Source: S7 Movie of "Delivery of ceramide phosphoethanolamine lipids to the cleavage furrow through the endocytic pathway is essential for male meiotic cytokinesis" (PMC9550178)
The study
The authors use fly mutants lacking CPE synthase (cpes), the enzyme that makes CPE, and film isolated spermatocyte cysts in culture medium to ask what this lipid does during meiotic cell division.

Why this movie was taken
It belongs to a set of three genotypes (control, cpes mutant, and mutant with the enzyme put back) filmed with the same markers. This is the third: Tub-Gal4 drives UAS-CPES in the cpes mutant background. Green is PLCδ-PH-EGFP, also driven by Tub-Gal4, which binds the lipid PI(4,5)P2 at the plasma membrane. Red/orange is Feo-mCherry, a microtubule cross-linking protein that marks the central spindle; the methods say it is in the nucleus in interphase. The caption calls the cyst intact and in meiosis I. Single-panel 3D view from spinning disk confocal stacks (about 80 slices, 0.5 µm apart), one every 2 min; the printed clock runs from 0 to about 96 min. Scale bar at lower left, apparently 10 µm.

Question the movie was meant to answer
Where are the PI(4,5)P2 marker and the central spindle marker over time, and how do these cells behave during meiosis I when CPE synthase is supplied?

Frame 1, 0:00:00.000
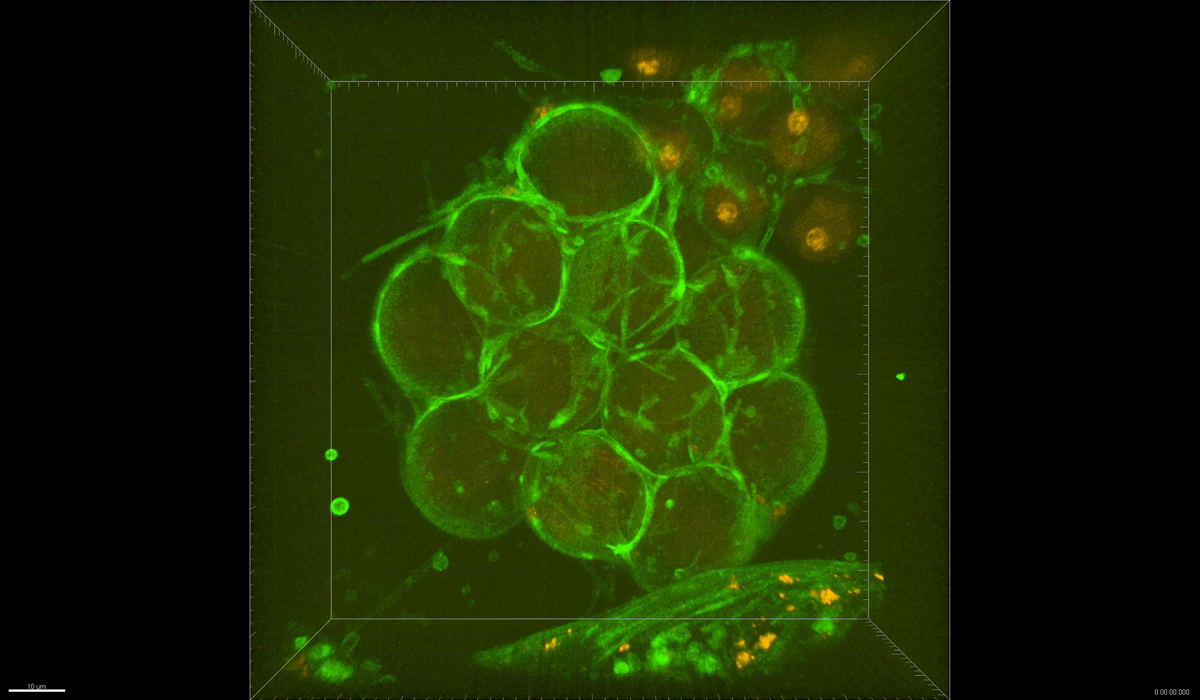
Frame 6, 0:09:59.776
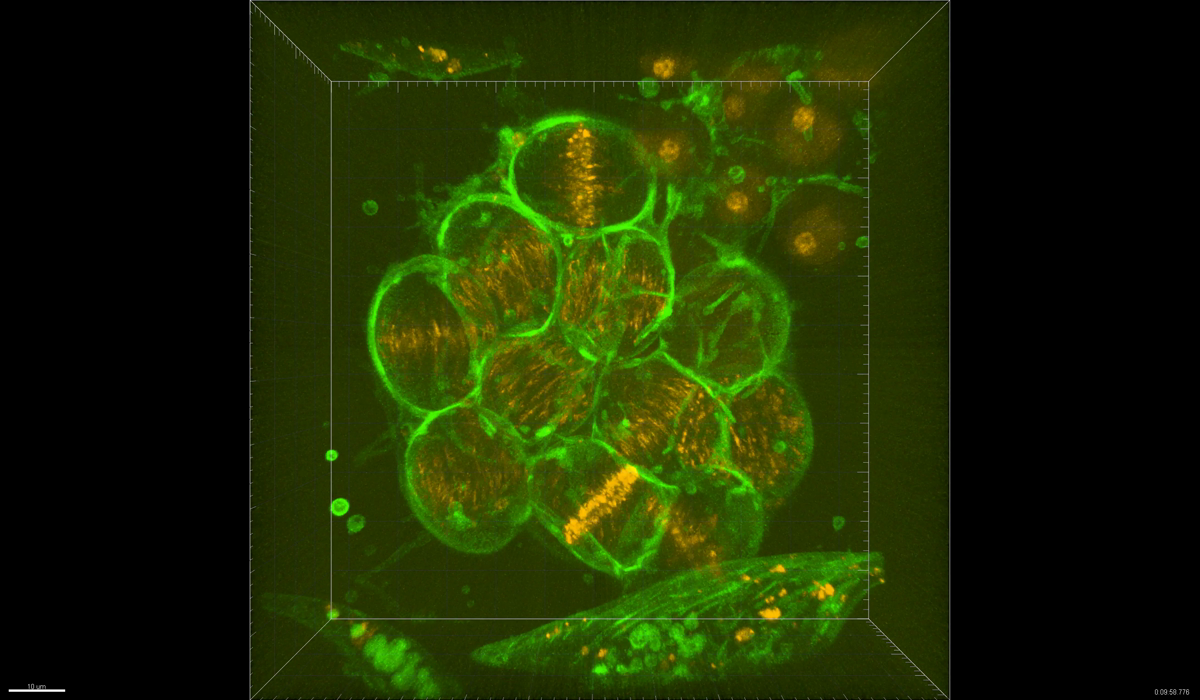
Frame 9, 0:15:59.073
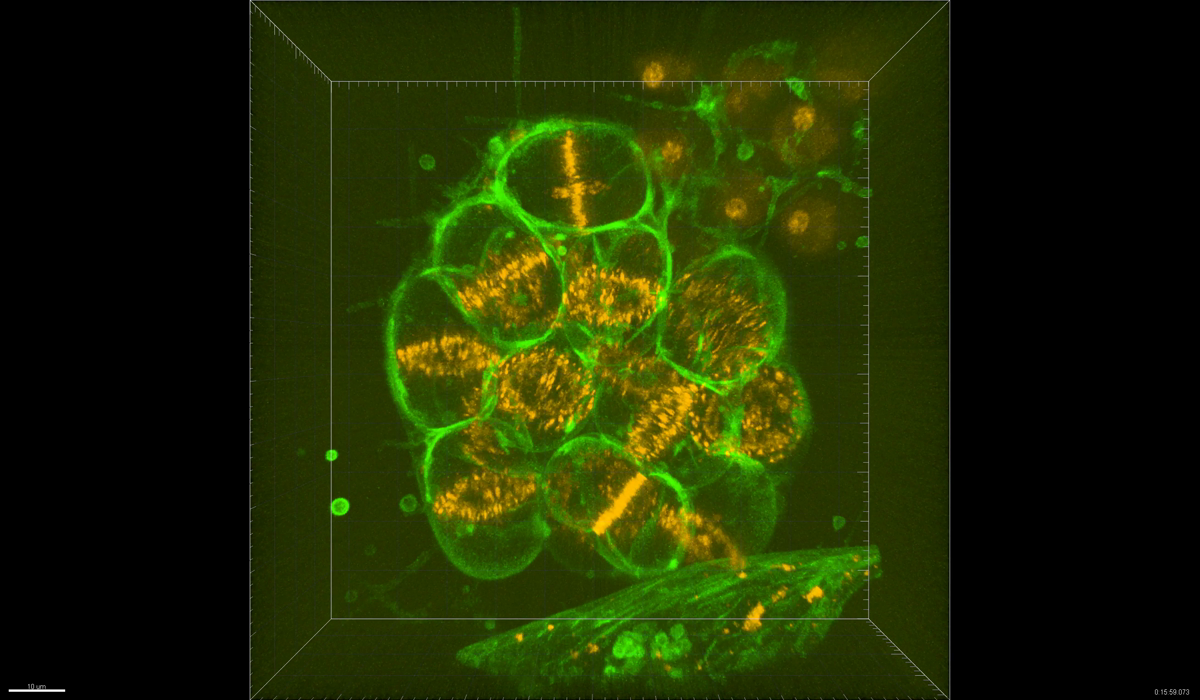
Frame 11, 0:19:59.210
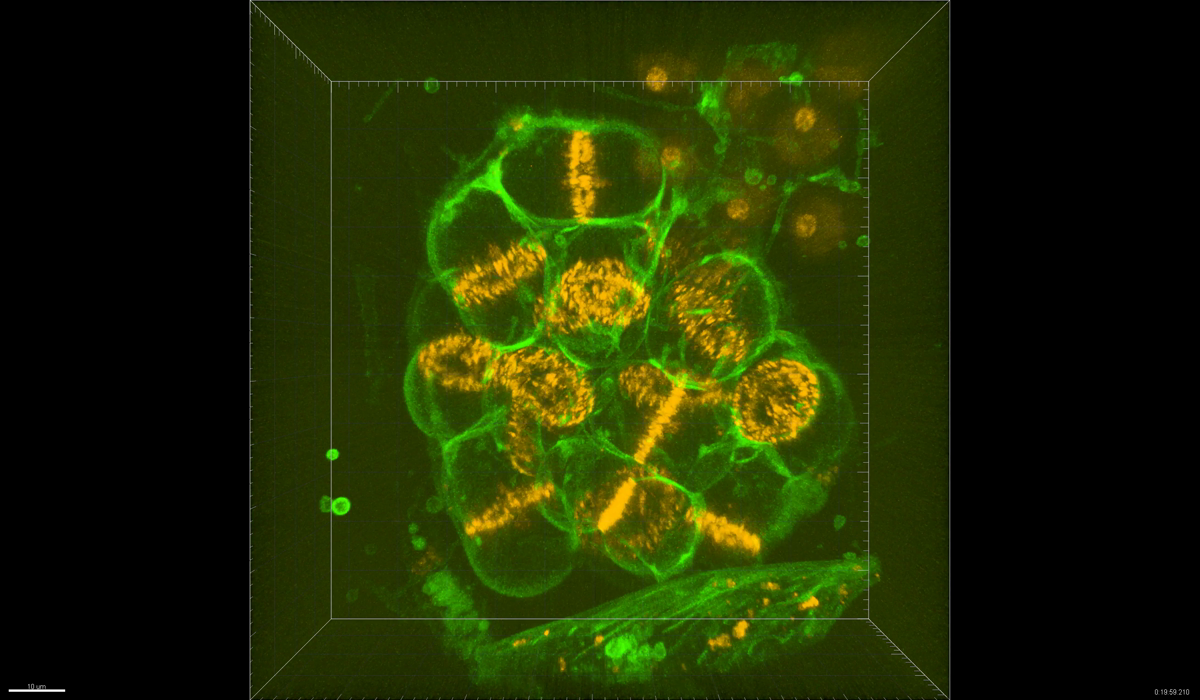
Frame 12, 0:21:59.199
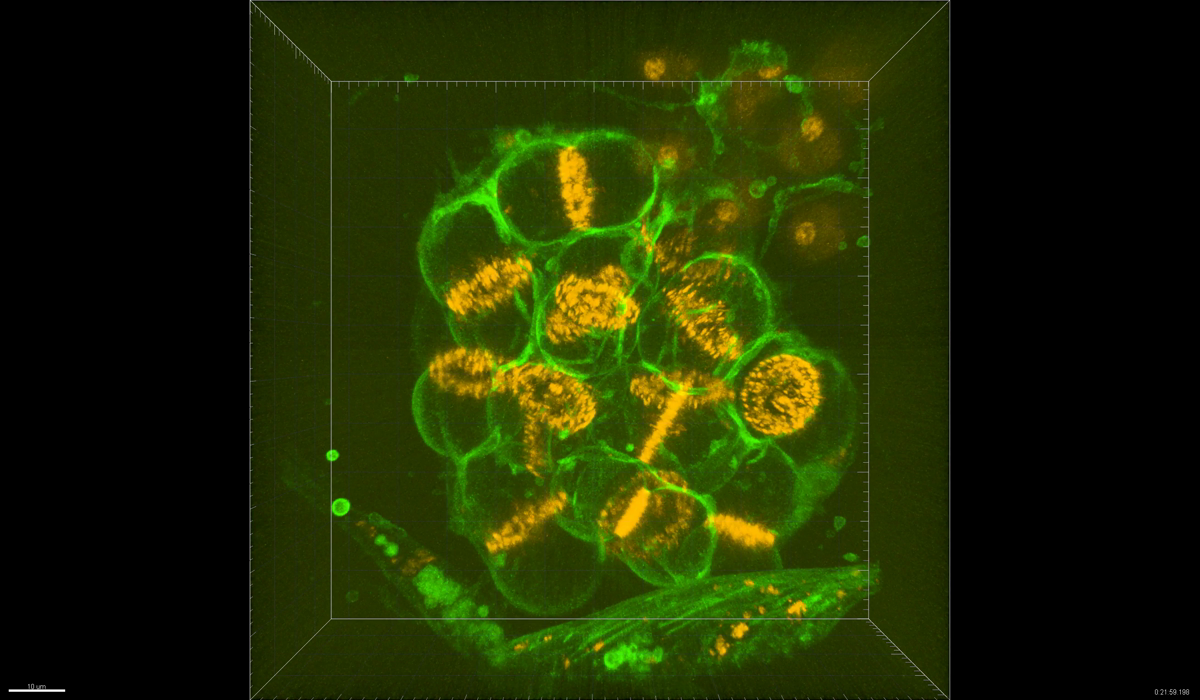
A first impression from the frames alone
Central spindle lifetime looks nearly constant per cell: early midzones are lost first, late ones last. Seen: the leader, its neighbour and the top cell gather Feo at about 0-6 min and lose most of it by 50-52 min. Most sisters gather at 8-10 min and lose it by 54-58 min. The laggard gathers at about 14 min and loses it by about 62-66 min. Known: sister germ cells share cytoplasm through ring canals, so one diffusible exit signal might be expected to end all midzones together. Inference: each cell may run its own clock from anaphase onset, or disassembly may be triggered locally when its furrow closes to a set size. Few cells can be followed from start to finish.

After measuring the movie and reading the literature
Sister-cell spindles formed first are lost first
In one group of connected fly sperm-forming cells, 12 of the 16 could be timed, and those that began building the central spindle (a microtubule structure used in cell splitting) earlier also lost it earlier, each after about 42 to 51 minutes, rather than all together.

What is untested comes first. No exit reporter was imaged, no furrow was blocked in S7, and exchange through ring canals was not seen, so the cause is inference. One cyst per movie was timed, and the mutant cyst does not by itself show the order (n=9, p=0.095).

Sixteen primary spermatocytes of a fly cyst are joined by ring canals and are usually said to divide together. The first reader noticed that, in a cpes mutant cyst with the enzyme put back, central spindles that gathered Feo first also lost it first.

All sixteen midzones can be tracked and twelve can be timed at both ends. Feo gathers between 0 and about 17-21 min and is lost between 49 and 64 min. Loss follows onset (r=0.85, p=0.0001, slope 0.82-1.0), with a lifetime of 46.3 +/- 2.6 min. Other thresholds give r of 0.74-0.75. The relation rests on early and late cells: without the two latest, the slope interval includes 0, and the seven middle cells, which start almost together, show no order.

The order repeats in a control cyst (11 cells, slope 0.94, 43.3 +/- 1.9 min) and a second rescue cyst (7 cells, r=0.98, three onsets by eye). In that cyst the slope is 1.33, excluding 1: late cells last 55 against 46 min. 'Nearly constant' is thus approximate.

The reader proposed a clock from anaphase or a trigger at furrow closure. In S7 they cannot be separated; midzone narrowing predicts loss as well as onset does, or slightly better (r=0.92-0.99 against 0.92). In cpes mutants, whose furrows stop near 13 um and reopen (Fig 4C), Feo is still lost, within open rings, after 44.3 min on average in nine timed S6 cells. So completed closure is not required. But one further S6 cell passes 53 min and some S3 cells lose Feo early by eye, so closure or ring attachment may tune the timing.

The best reading is that each cell carries its own telophase programme forward from its own anaphase. A single end signal for the cyst fits poorly, though coupling between cells that start together is not excluded.

The paper reports late-telophase Feo loss and aligned furrow kinetics, not sister lifetimes. Earlier live work describes almost synchronous cysts with reproducible durations. Stereotyped divisions started at slightly different times would predict this result, so it is a modest extension of known behaviour.

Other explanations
1) One shared exit signal (slope 0). For: no order among the seven middle cells of S7; the S6 interval includes 0; near-synchronous neighbours could be coupled. Against: all-cell slopes in S7, S5 and S4; loss spread over 14 min in S7, 13 in S5, about 26 in S4's seven cells. About 0.08.
2) Local trigger at a set furrow size. For: in 8 S7 cells, midzone narrowing to 70, 55 and 45 px predicts loss with r=0.92, 0.95, 0.99, against 0.92 for onset; residual SD of the interval 2.4, 2.0, 1.8 against 2.1 min. Mutant lifetimes vary about twice as much as control. Against: slopes of 1.32-1.43 rather than 1; the 45-px landmark lies nearer the end; narrowing itself follows onset by 27-31 min; mutants lose Feo without closure. S7 alone cannot separate this from a clock. About 0.3.
3) A start signal that travels through the cyst, with stereotyped progress afterwards. It predicts the same slope and could be the cause of the stagger; lineage and bridges cannot be read, so it is untested and not exclusive of the leading view.
4) Depth, bleaching or threshold artefact. Against: late cells stay bright longest, and four threshold pairs give the same sign. About 0.03.

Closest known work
Nearest opened: PMC5957430 (passages). Intact fly spermatocyte cysts filmed through MI and MII; up to 16 cells go 'almost synchronously', with MI 58 +/- 6 min per cyst (n=13) and similar dynamics within and between cysts. Same: stereotyped durations, slight asynchrony. What is left as new: sister-by-sister midzone onset against loss, and that order being kept to the end. PMC9550178 (source): same movies, Feo lost in late telophase, no per-cell lifetimes. PMC8870657 (passages): review; divisions 'in synchrony', ring canals pass some proteins; no exit timing. PMC5577909 (abstract only): connected spermatogonia die together, a shared signal in the same lineage. A gradient of meiotic stages within fixed cysts is known from memory, not checked.

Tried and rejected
Automatic onset failed for S4 cells g, h, i (nuclear and neighbour signal); with automatic onsets only, S4 gives n=4, r=0.93, slope 1.47 at one threshold pair, and at the other n=8, r=0.86, slope 1.44, lifetime SD 6.7 min, with h wrongly early. S4 cells a and b began before the first frame, so they were left out of the regression (loss at 45.9 and 47.3 min). S7 cells D2, H2, I and L had no clean onset and were left out. S6 anchors were placed by hand and its Feo scatters over the cortex; at the lower loss threshold r falls to 0.49, lifetime SD 5.7 min. The paper's 'premature' mutant loss: seen by eye in some S3 cells, not in the S6 mean. Six searches found no paper measuring sister midzone lifetimes in a cyst; older papers outside open PMC were not searched. Not run: S2 timing, quantitative S3 timing, furrow diameter in S6.

